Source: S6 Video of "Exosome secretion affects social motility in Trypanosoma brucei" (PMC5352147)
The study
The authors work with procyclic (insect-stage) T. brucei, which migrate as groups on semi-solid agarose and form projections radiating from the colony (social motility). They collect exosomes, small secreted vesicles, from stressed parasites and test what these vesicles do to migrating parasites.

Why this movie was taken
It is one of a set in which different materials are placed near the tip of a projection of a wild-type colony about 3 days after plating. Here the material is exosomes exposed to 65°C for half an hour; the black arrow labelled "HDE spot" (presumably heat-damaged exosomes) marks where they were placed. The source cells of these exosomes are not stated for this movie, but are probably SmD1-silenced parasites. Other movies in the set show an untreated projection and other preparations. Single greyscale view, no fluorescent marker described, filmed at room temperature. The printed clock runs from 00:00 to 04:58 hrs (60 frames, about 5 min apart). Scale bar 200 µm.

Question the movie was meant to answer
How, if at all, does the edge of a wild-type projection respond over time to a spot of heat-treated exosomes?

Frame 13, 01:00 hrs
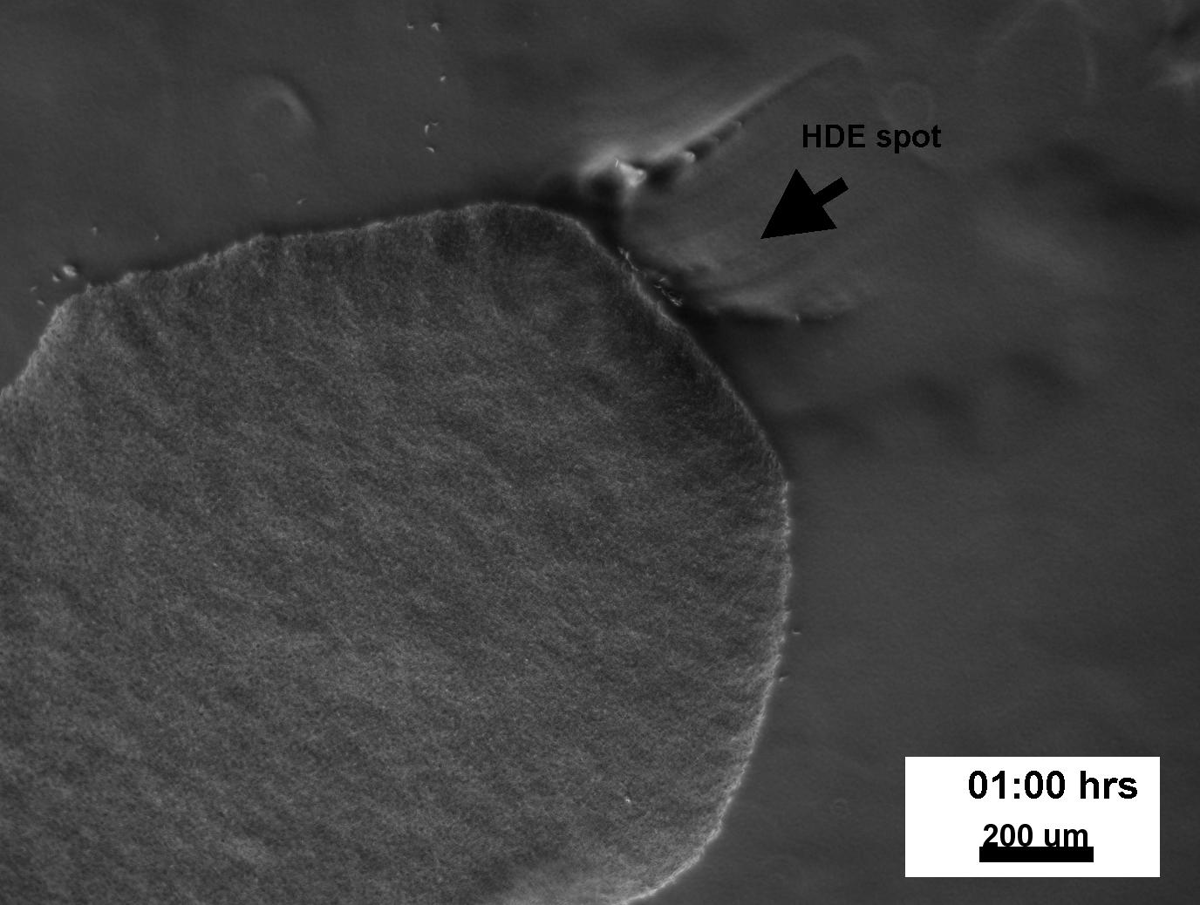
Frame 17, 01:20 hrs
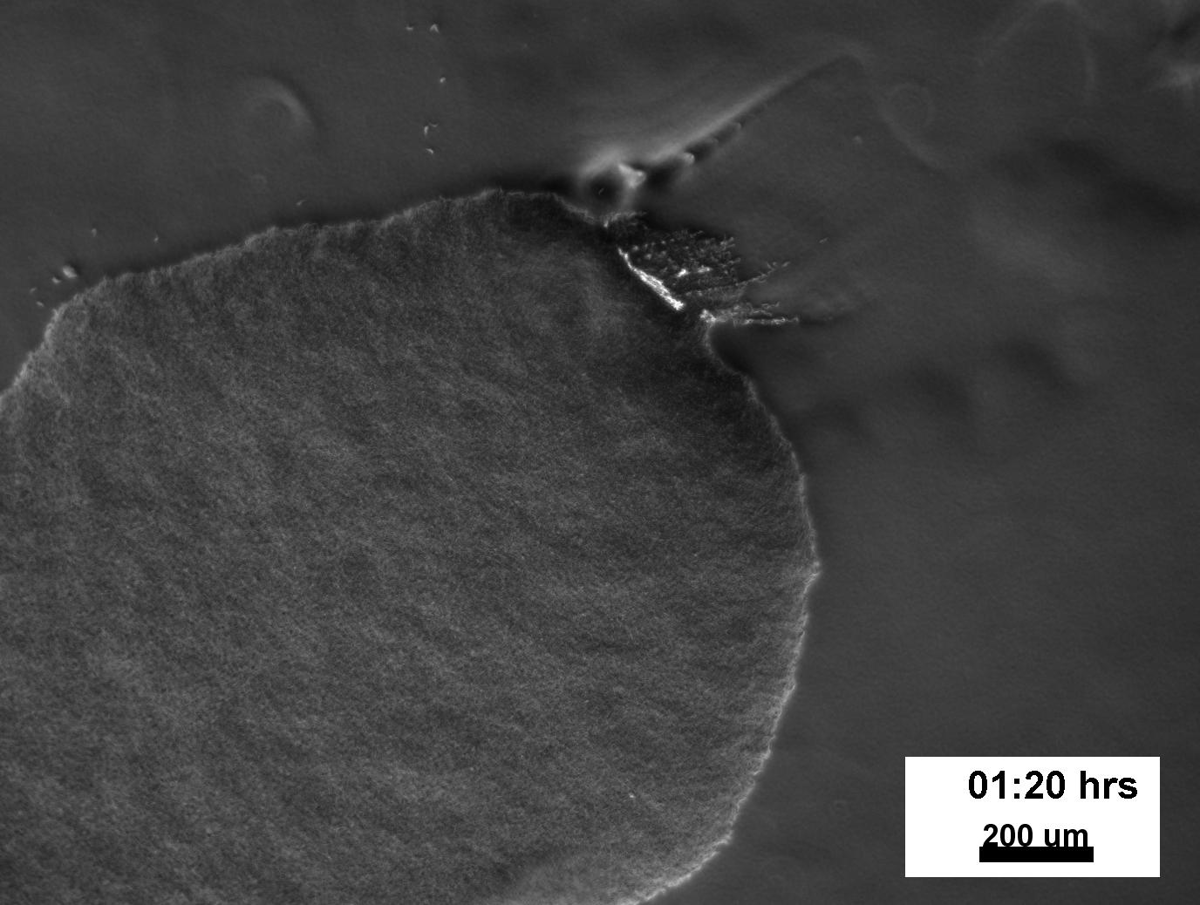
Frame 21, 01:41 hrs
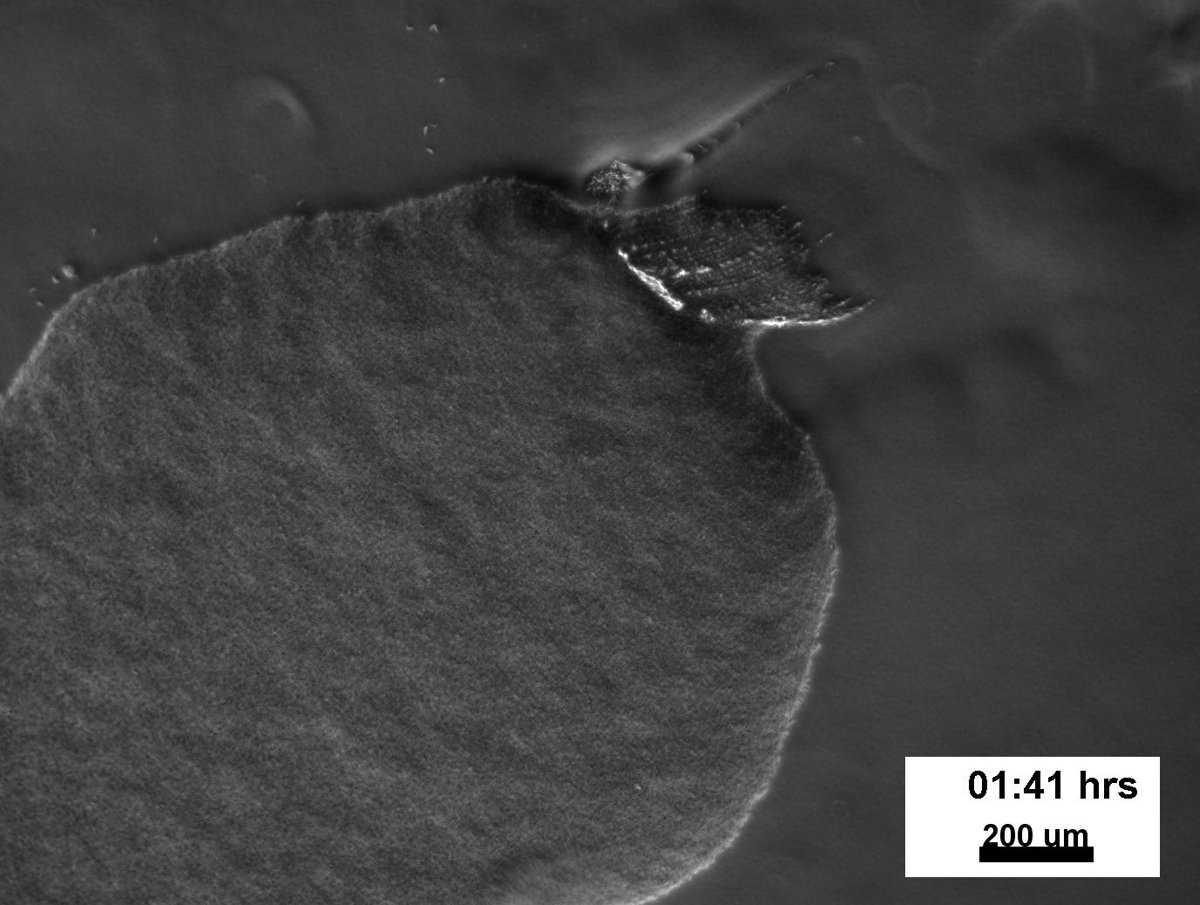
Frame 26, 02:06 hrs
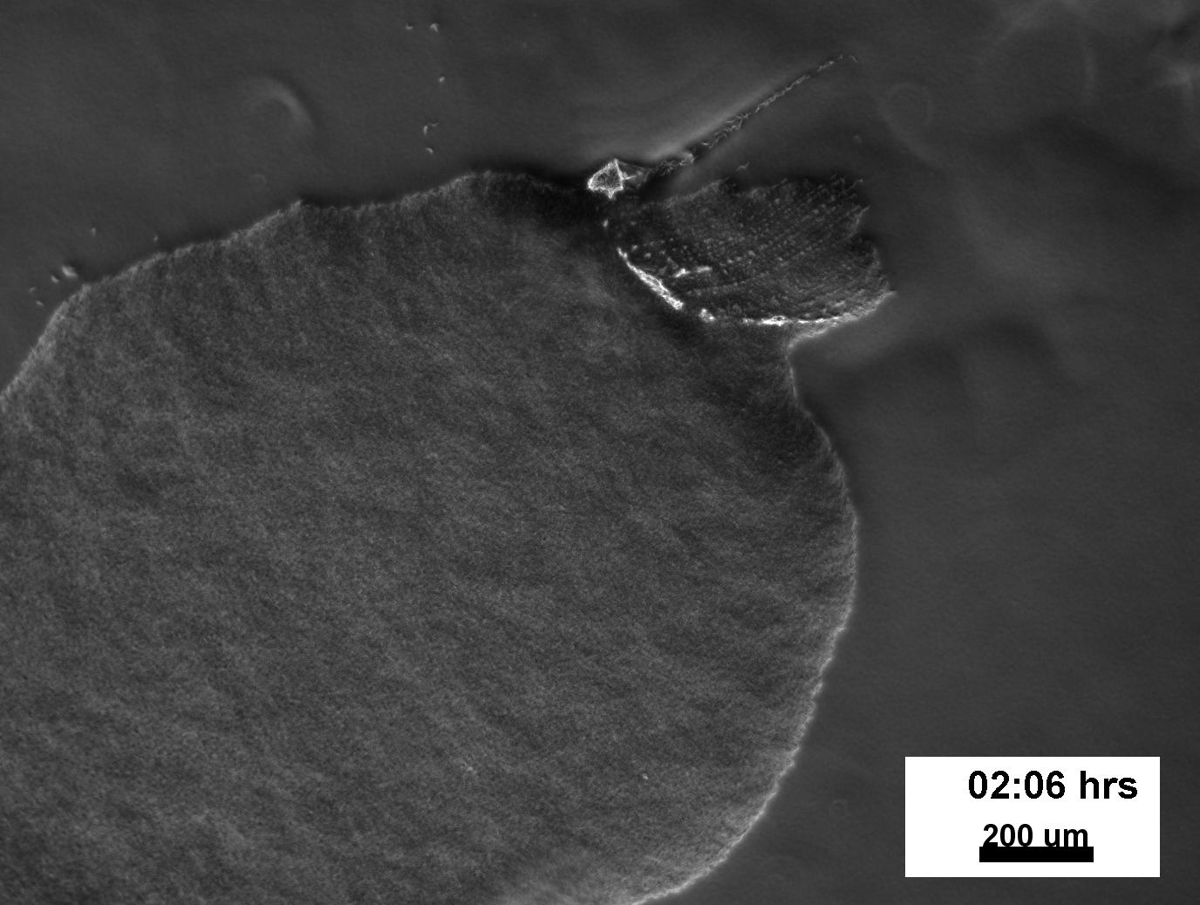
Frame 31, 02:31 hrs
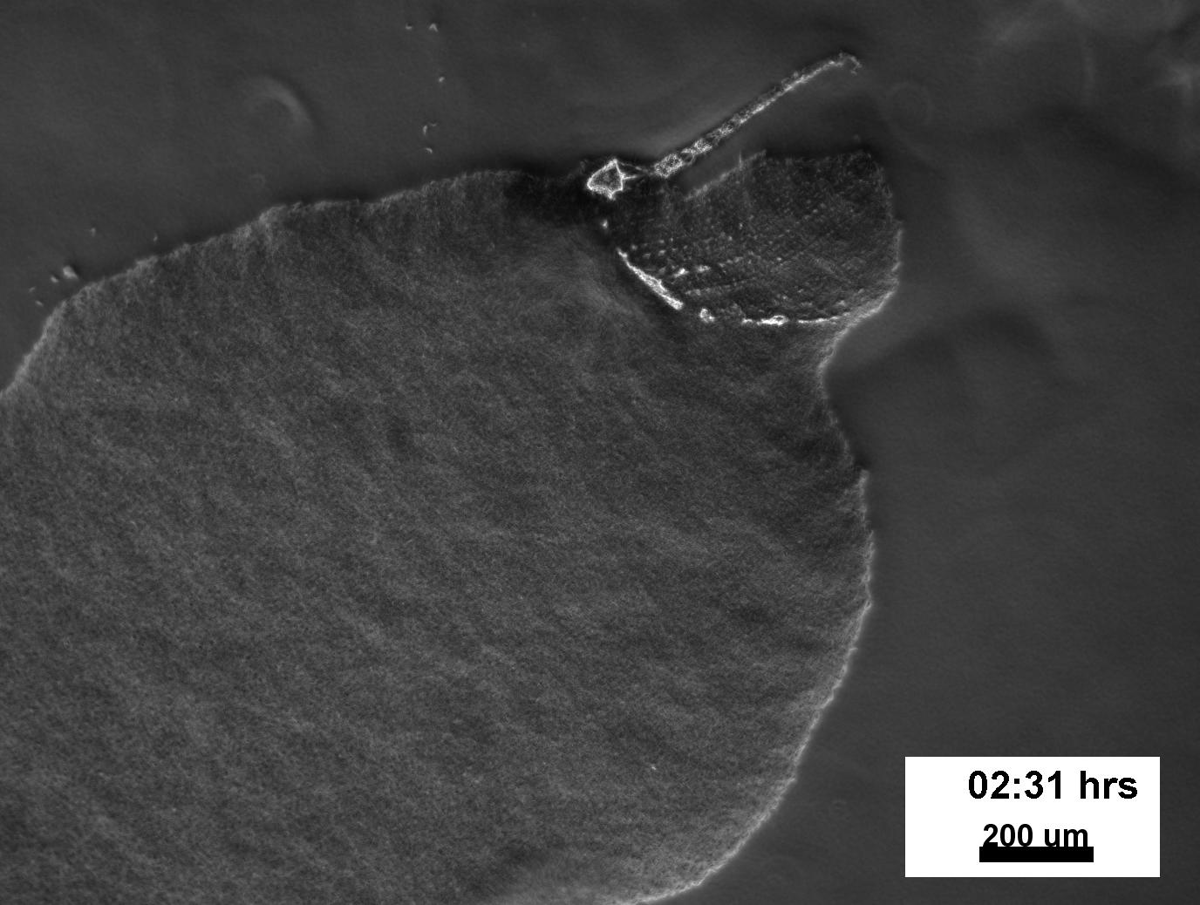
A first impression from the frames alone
Group advance stalls at the ridge, then breaks through in a fast burst along surface lines. Seen: the spot-facing margin flattens against the disturbed agarose by about 00:50-01:00, and small bright bodies appear just outside it. A strip then lights up at 01:05 and streaks run more than 100 µm in a few minutes (01:15-01:20), while the shoulder keeps its slow pace. Known: these parasites live in a thin fluid film whose edge confines them. Inference: the fluid edge is pinned at the ridge and then wicks into grooves, so capillarity sets a second, much faster mode of spreading. If so, pipette damage to the gel can imitate attraction in exosome assays. The new lobe becomes the foremost part of the projection by the end, so a surface defect may redirect the whole group.

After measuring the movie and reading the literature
Parasite swarm speeds up across disturbed gel
In one movie, when a swarm of insect-stage trypanosomes reached a visibly creased patch of agarose, its edge moved over the patch two to three times faster than over smooth gel beside it for about an hour, without having stopped first; whether the creases, leftover liquid or the placed material caused this was not tested.

What is missing comes first. No control marks the gel without material, no liquid was imaged, and the burst appears once, in 1 of 6 movies looked at. The cause is therefore untested.

Procyclic trypanosomes on agarose swim in a thin fluid layer whose border stops them. Here the border meets a visibly disturbed patch.

The burst is real. Inside the patch the front moves at a median 4.7 µm/min in frames 13-18 and 3.35 in frames 19-26, against 1.75 and 1.45 on the neighbouring shoulder. By frames 27-36 it is 1.6. Thresholds of 3 and 5 give the same picture. Bare gel and shoulder stay steady, so focus, splicing or drift are unlikely.

The stall is not confirmed. Over frames 6-12 the margin facing the spot advanced at 1.31 µm/min, the shoulder at 1.41. In the last 15 minutes 3 of 4 spot-facing rays were slower than the shoulder rays, the slowest about 0.7 µm/min, but none stopped. Mild slowing remains possible.

The three main bright features lie on bands visible before any cell arrived. Moving trypanosome-sized bodies sit ahead of the sheet at frame 13 and further out at frame 14. A knot and a crease also fill along themselves before the sheet closes in.

Best explanation, about 0.7: relief or leftover liquid gives cells a ready path that the group then fills. The two cannot be separated. The narrower idea of a pinned edge that later wicks gets about 0.25. Chemical attraction is less likely, because the edge did not accelerate before arrival as reported toward E. coli, but is not excluded. Scouts may contribute; bodies ahead of the shoulder at time zero were absorbed with no burst of this size.

Other movies do not repeat it (0 of 5). S3 crosses a gel ridge with no burst. In S8 a groove fills slowly, about 1 µm/min by eye. S9 debris is crossed faster than adjacent clean gel but hardly faster than its own earlier clean front. S7 cannot be tested and S4 has no ridge.

The source text says cells crossed damaged exosomes and did not escape; Fig 12 has no S6 stills. Fig 11's image and S10 Fig were not seen. That no-retreat conclusion is not overturned. The nearest paper, a trypanosome model, names gel defects as an untested influence, and bacterial swarms are known to respond to surface tension and roughness. What is new is one measured, unreplicated trypanosome instance. A decisive test is buffer placed with and without touching the gel, filmed at seconds per frame with tracer beads.

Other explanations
1. Leftover liquid or dried solute makes the patch wetter, with relief unimportant: about 0.35, a half of the 0.7. For: cells range over the whole patch, not only its lines. Against: leading streaks follow lines. S9 does not decide: debris 2.1-2.2 against 0.7 on clean gel beside it, but only about 1.1 times its own earlier clean front (1.9); its scale bar was not detected and debris may disturb the map.
2. Attraction to the heat-treated material: about 0.1. Projections accelerate before reaching E. coli (PMC7426175). Against: no acceleration before arrival; onset at the ridge; crease away from the arrow also fills. Not excluded, since no spot-free gel mark was filmed.
3. Scouts inducing a pseudopod (PMC2813273): about 0.15 as main cause, likely contributor. For: single cells ahead at f12-14. Against: many single bodies ahead of the shoulder at 00:00 were absorbed by about f5 with no burst of this size.
4. Artefact of focus, splice or drift: below 0.05. Shoulder and bare gel stay steady through the burst. The arrow overlay disappears at f14, which affects only one difference image.

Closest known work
Nearest: PMC13489481 (opened), T. brucei colony model. It says agarose invariably has small defects that could locally change resistance to expansion and leaves this to future experiments. Same idea; left as new here is one measured instance.
PMC7426175 (opened): acceleration toward E. coli; asks whether a physical perturbation of the agarose could explain attraction. The control's outcome was cut off in what I read, so it may already answer part of this.
PMC7987620 (opened): cells stopped by the fluid border of a thin layer.
PMC2813273 (opened): scouts and pseudopods.
PMC4616241 (opened): B. subtilis streams out where the surface-tension barrier is breached. Different organism.
PMC10783106 (opened): agar roughness and wetness guide B. subtilis expansion. Different organism.
PMC11653114 (opened by keyword): no match in its body text.

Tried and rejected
Whole-patch drift correction failed as the colony changed, replaced by landmark templates, of which one worked. Automated crease track rejected: static knot exceeds threshold from the start. S7 cannot test entry: grooves occupied at frame 1. S9 used only for ratios, and inconclusive. A full stall was looked for on rays and in the arrival map and not found; the same measures find the burst. An earlier suggestion that S9 favours wetness is withdrawn.

